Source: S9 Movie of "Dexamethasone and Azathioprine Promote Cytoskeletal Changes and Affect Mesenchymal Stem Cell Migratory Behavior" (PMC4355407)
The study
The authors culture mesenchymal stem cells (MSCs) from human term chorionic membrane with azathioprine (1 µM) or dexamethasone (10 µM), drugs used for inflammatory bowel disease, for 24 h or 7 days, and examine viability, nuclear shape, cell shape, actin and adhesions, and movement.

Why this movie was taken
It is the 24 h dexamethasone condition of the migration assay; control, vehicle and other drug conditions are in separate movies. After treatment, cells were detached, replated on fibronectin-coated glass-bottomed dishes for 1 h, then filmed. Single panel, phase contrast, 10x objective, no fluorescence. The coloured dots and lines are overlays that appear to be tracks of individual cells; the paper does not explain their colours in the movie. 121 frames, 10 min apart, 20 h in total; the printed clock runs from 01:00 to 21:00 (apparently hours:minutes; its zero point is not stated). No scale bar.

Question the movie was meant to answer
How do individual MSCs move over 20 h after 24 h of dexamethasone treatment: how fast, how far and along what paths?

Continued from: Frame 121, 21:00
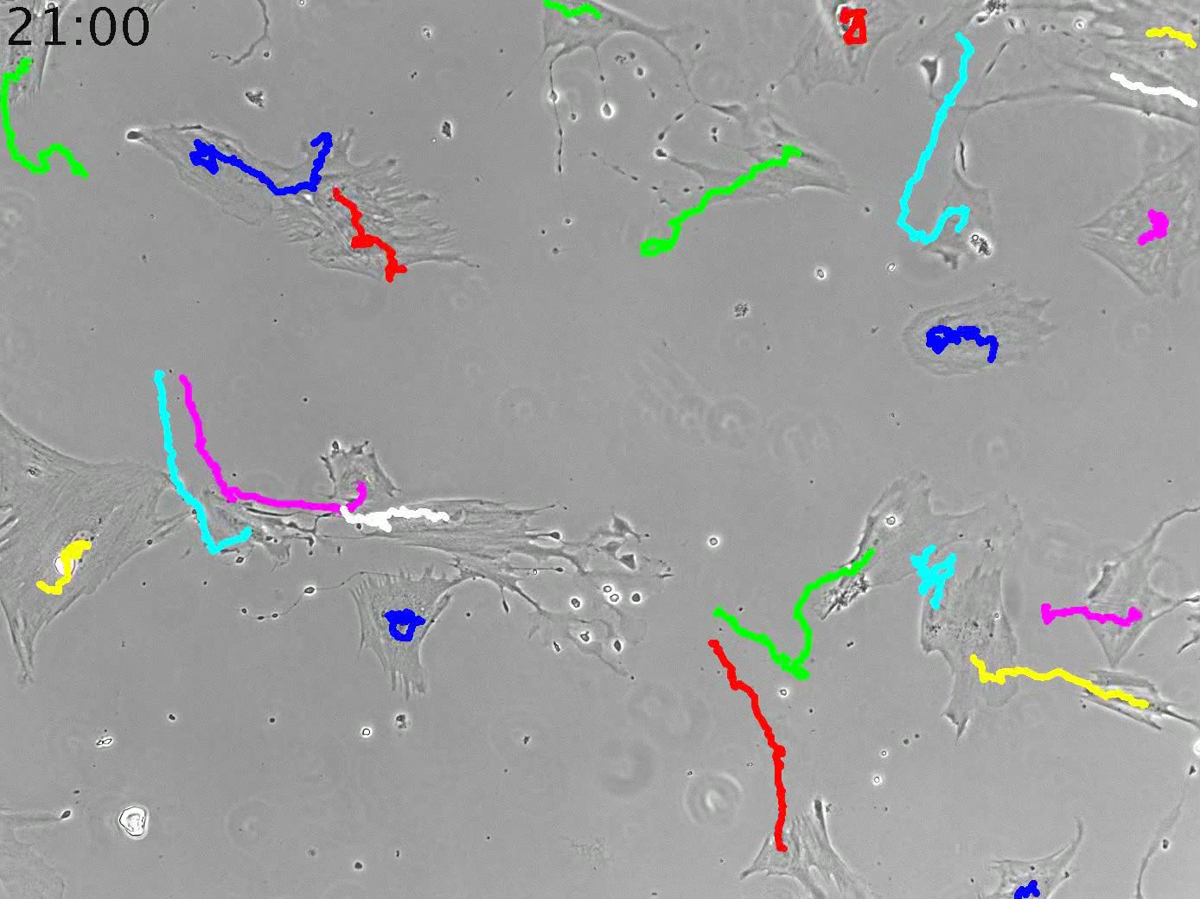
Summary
Mesenchymal stem cells replated on fibronectin spread, polarise and then travel only if one end wins. At 01:00 most were unpolarised discs. From 01:50 many pulled in between adhesive corners to become spindles and stars, probably through actin assembly at tips and myosin tension between them. Through about 05:00 protrusion outran travel: opposing arms formed and collapsed while bodies barely moved. One cell divided by 05:10, and its daughters flattened quickly. By 07:30 cells with one dominant end were travelling. Between 10:00 and 15:00 rear release had mixed effects. The central spindle shifted slightly toward new upper lobes before its old end let go, then travelled steadily afterwards; the lower cell of the touching pair moved before its tail broke and slowed after; the upper-right cell slid forward on losing its tail, then lost polarity. From 15:00 contacts, anchors and competing fronts accompanied turns, reversals and stalls. The daughters parted by 17:30. By 21:00 most cells still remodelled their edges faster than their bodies moved.

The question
Individual cells behaved very differently. Comparing 01:00, 07:30, 17:30 and 21:00, some tracks stay as tangles within one cell width, as for the small cell below the multi-pointed one. The farthest travellers, a daughter and the lower cell of the touching pair, end nearly three initial disc diameters from their starts. Averaged over two-hour windows, clearly tracked cells moved about 0.1–0.16 disc diameters per hour, slowest at 03:00–05:00; the faster daughter briefly reached about 0.4. Paths include fairly straight runs, sharp turns and reversals, and speed is intermittent. The movie answers path shape and relative distance clearly, but absolute speed only partly: there is no scale bar, some tracks start late, and some cells leave the field. In the paper's companion movies, taking the same magnification, the typical greatest span of a final track is similar: about 1.3 disc diameters here, 1.3 in the control, 1.3 in the 7-day vehicle and 1.7 after 7 days of dexamethasone, with wide overlap. With one field each and tracks of unequal duration, these show no obvious effect of 24 h of drug but cannot exclude one.

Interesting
1. Sister cells travelled on nearly parallel paths from about 07:30 to 12:30, then diverged near neighbours. They may inherit polarity or share cues from contact and substrate. The observation is firm, but it is one division. Track many sister pairs against unrelated neighbours, and separate sisters on micropatterns.

2. The multi-pointed cell kept long, beaded, branched strands that repeatedly collapsed yet regrew fans (for example 19:20), while its body barely moved. Rear retraction may be incomplete, or strands may keep adhesions and microtubules that restart protrusion. Confidence is high for regrowth and low for cause. Image actin, paxillin and tubulin live, perturb myosin II gently, and compare with untreated cells.

3. Retreating cells left specks and strands on the substrate (the lower pair cell at 10:30, the spindle at 11:50, the multi-pointed cell's rounded remnants by 15:00). These could be torn adhesions, retraction-fibre remnants or migrasomes, vesicles that form on retraction fibres and detach when these break (PMC5674152), and might guide later cells. Their appearance is fairly certain, their identity is not. Label membrane, integrin and tetraspanin-4, then test whether cells prefer or avoid marked tracks.

